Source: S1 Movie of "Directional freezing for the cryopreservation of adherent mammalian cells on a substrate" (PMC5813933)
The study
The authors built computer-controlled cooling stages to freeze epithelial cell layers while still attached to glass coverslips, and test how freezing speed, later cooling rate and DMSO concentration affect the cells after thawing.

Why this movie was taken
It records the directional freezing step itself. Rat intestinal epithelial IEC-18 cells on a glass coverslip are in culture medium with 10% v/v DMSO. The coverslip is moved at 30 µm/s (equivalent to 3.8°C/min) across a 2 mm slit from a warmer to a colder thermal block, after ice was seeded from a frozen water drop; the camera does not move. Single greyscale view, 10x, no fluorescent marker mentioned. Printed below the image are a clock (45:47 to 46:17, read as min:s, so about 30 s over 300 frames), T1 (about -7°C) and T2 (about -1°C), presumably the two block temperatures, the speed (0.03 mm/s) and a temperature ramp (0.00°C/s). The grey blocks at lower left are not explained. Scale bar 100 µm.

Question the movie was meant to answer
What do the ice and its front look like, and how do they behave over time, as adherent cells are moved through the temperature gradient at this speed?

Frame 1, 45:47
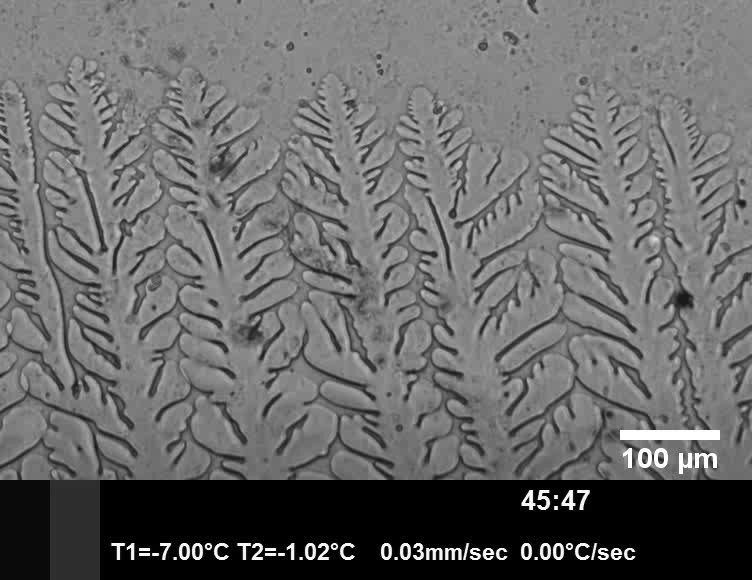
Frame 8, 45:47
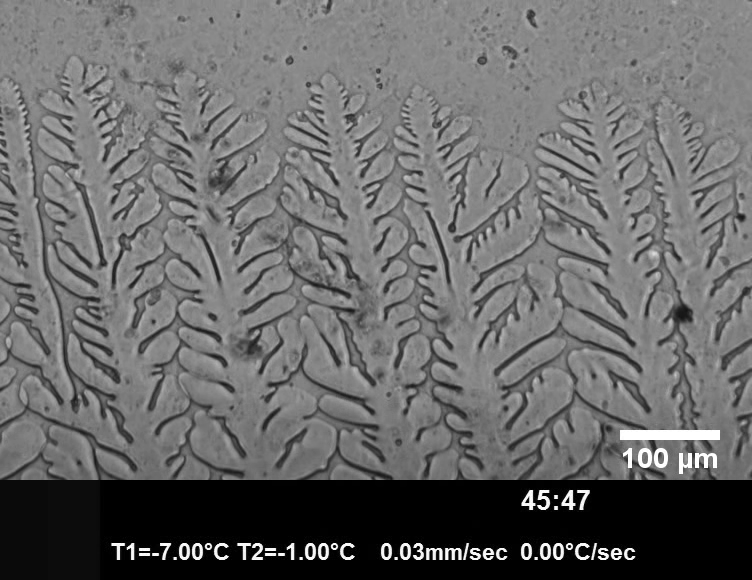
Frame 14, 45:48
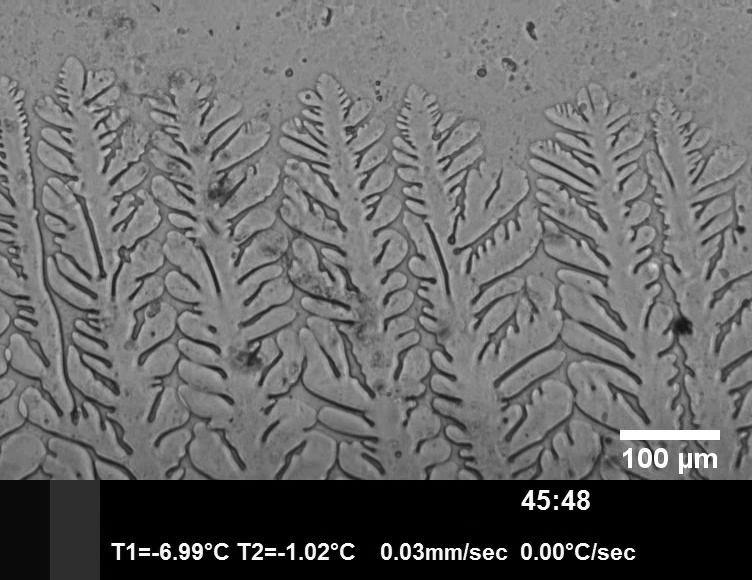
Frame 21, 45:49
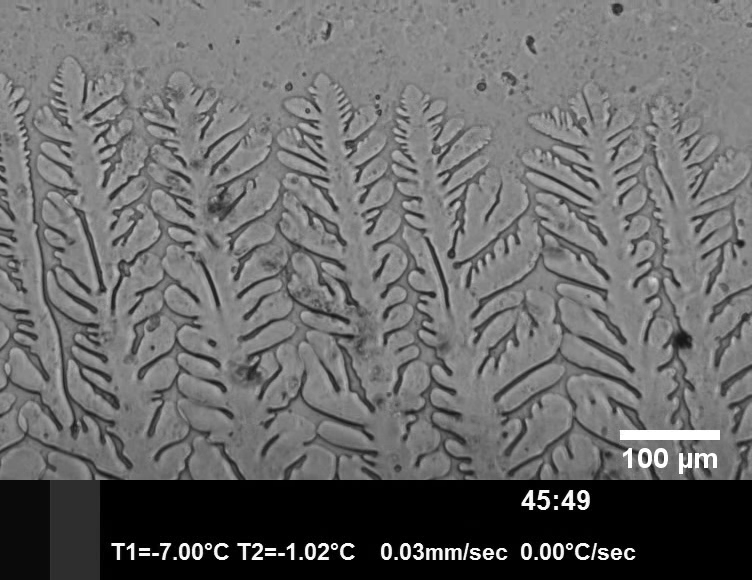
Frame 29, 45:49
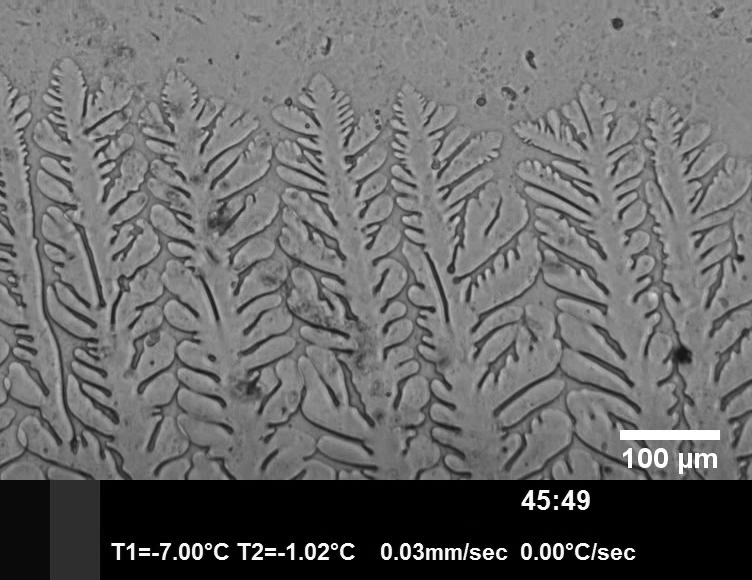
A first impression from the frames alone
Ice covers far more of the cell layer than the ice fraction expected so close to the melting point. Seen: within roughly 100 µm of the tips, ice lobes already cover most of the area and leave only narrow channels. Established: close to the melting point of a solution, only part of the water is frozen. By a simple ideal-solution lever rule the fraction is about 1 - Tm/T, so if the liquidus is near -3°C, about 1°C further cooling freezes roughly a quarter. Inference: the ice probably does not fill the liquid depth, so a concentrated liquid layer may lie above or below it. If it lies below, cells under apparently solid ice could still be bathed in DMSO-rich liquid, and the 2D channel pattern would be a poor map of what cells experience. The liquidus and chamber depth are not given.

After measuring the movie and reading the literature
Ice looks fuller than freezing chemistry allows
In one freezing run filmed from below, ice covers roughly 60% or more of the cell layer soon after the front passes, more than the share of water that should be frozen so near the melting point, so the ice probably does not fill the liquid's depth; whether liquid lies between ice and cells was not seen.

When a cell layer freezes, cells are hurt or spared partly by whether they meet ice or the concentrated liquid that ice leaves behind. In this movie feathery ice seems to cover most of the cells at once, which the first reader found surprising so near the melting point. What is missing comes first: nothing here resolves depth, and the liquidus, film thickness and local temperature were not measured, so the cause is inferred.

The cover is real, in one run (1 movie, 30 sampled frames). Counting dark edges as liquid, ice occupies 0.55-0.60 of the area about 100 px behind the tips and 0.63 farther back; mean 0.617, SD 0.023, with another 0.269 in edge lines. A stricter bright-only count gives 0.556.

Methods place the blocks 3°C either side of melting, with cells face down in a film between coverslip and slide. The working melting point is then about -4°C, and the lever rule allows 34% ice at -6.1°C and 43% at the -7°C block; with -3°C it allows 51% and 57%. Cover clearly exceeds the first pair but only marginally the last, which the bright-only count does not exceed. Printed scale and stated speed disagree 1.5-fold, without affecting this ceiling.

The likely reason is geometry: rounded or flat dendrites do not fill the film, and a top view counts their widest outline. Rounding alone nearly suffices at -3°C; at -4°C the ice must be thinner. Cell-layer texture survives inside lobes (correlation 0.43-0.46 against about zero in shifted controls; 0.23 at 20x), but at 20x it is weaker than in channels, 0.48. Cell outlines run under ice clearly in 1 of 5 Fig 3A panels, at 0% DMSO; at 10% I could not make them out. Overlap means different depths. It does not show liquid between ice and cells, the reader's most interesting step.

The paper pictures these patterns but reports no ice fraction or height, and sketches ice among cells in one plane. The nearest opened work compares DMSO channels with equilibrium volume, without cells or a moving front; others describe partial freezing between plates and liquid enveloping ice in films. Eight searches found no measurement of ice height over attached cells.

Verdict: cover confirmed; incomplete depth filling probable; a liquid layer over cells unproved. Depth-resolved imaging with an excluded dye, plus liquidus and film thickness, would settle it.

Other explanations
A. Rounded full-depth ridges touching both the slide and the cells, liquid only in wedges at the edges: about 17%. For: enough alone if Tm is near -3°C and the frame is near the cold end of the slit (brightness falls from 135 to 104 toward the bottom, a check, perhaps the slit edge). Against: insufficient at the working Tm of about -4°C.
B. Sample colder than thought, so cover equals equilibrium fraction: about 3%. Against: needs -8 to -11°C, colder than the -7°C block.
C. Segmentation or optical error (lensing, halo, mislabelled channels, false ice): about 6%. For: dark lines are 27% of area, false ice 2-13% ahead of the front, bright-only cover 0.556. Against: dark lines were counted as liquid; thresholds agreed; outlines follow lobes by eye.
D. Local DMSO depletion so the film really freezes more: about 4%. Against: at 30 µm/s with diffusivity of a few 1e-10 m²/s the diffusion length is only ~10-20 µm (general knowledge).
Unresolved within the main explanation: whether the liquid is on the cell side, the slide side or both. That ice and cells both look sharp at 10x limits their separation only loosely.

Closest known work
Nearest: PMC12408769 (passages read): 10 wt% DMSO between slides; phase diagram sets liquid:ice volume, compared with 2D channel width, and the mismatch is explained by Ostwald ripening. Same: projected channels against equilibrium volume in DMSO. Differs: no moving front, no adherent cells, no liquid layer above or below ice in the passages read.
PMC8990518 (passages read): dendrites between plates 17-135 µm apart first freeze only a fraction of the water; the rest is modelled as freezing inward from the plates. Differs: pure water, thermal control, no cells.
PMC4261172 (passages read): citric acid and sucrose in 5-10 µm films; an ice framework enveloped by less concentrated liquid. Differs: other solutes, deep supercooling, no cells.
PMC5813933: the source.
What is left as new: only the cover-versus-volume mismatch over an attached monolayer at a moving front. Other hits were seen as titles/abstracts only.

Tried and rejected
Structure-tensor angles, to test whether side branches lie at 60° (ice basal plane parallel to glass): dominated by 0°/90° peaks with broad shoulders, so plate-like ice is not supported by it. Slope of cover with distance as a lever-rule test: not discriminating. Motion of cells ahead vs ice behind: 577 vs 587 px, no depth information. Area in Figs 2A/3A by eye only; figure files were not available to scripts. Correlation under ice could include dirt on the glass or fixed structure, so it is used only for overlap. Per-frame tabulation against the ceilings was not run.

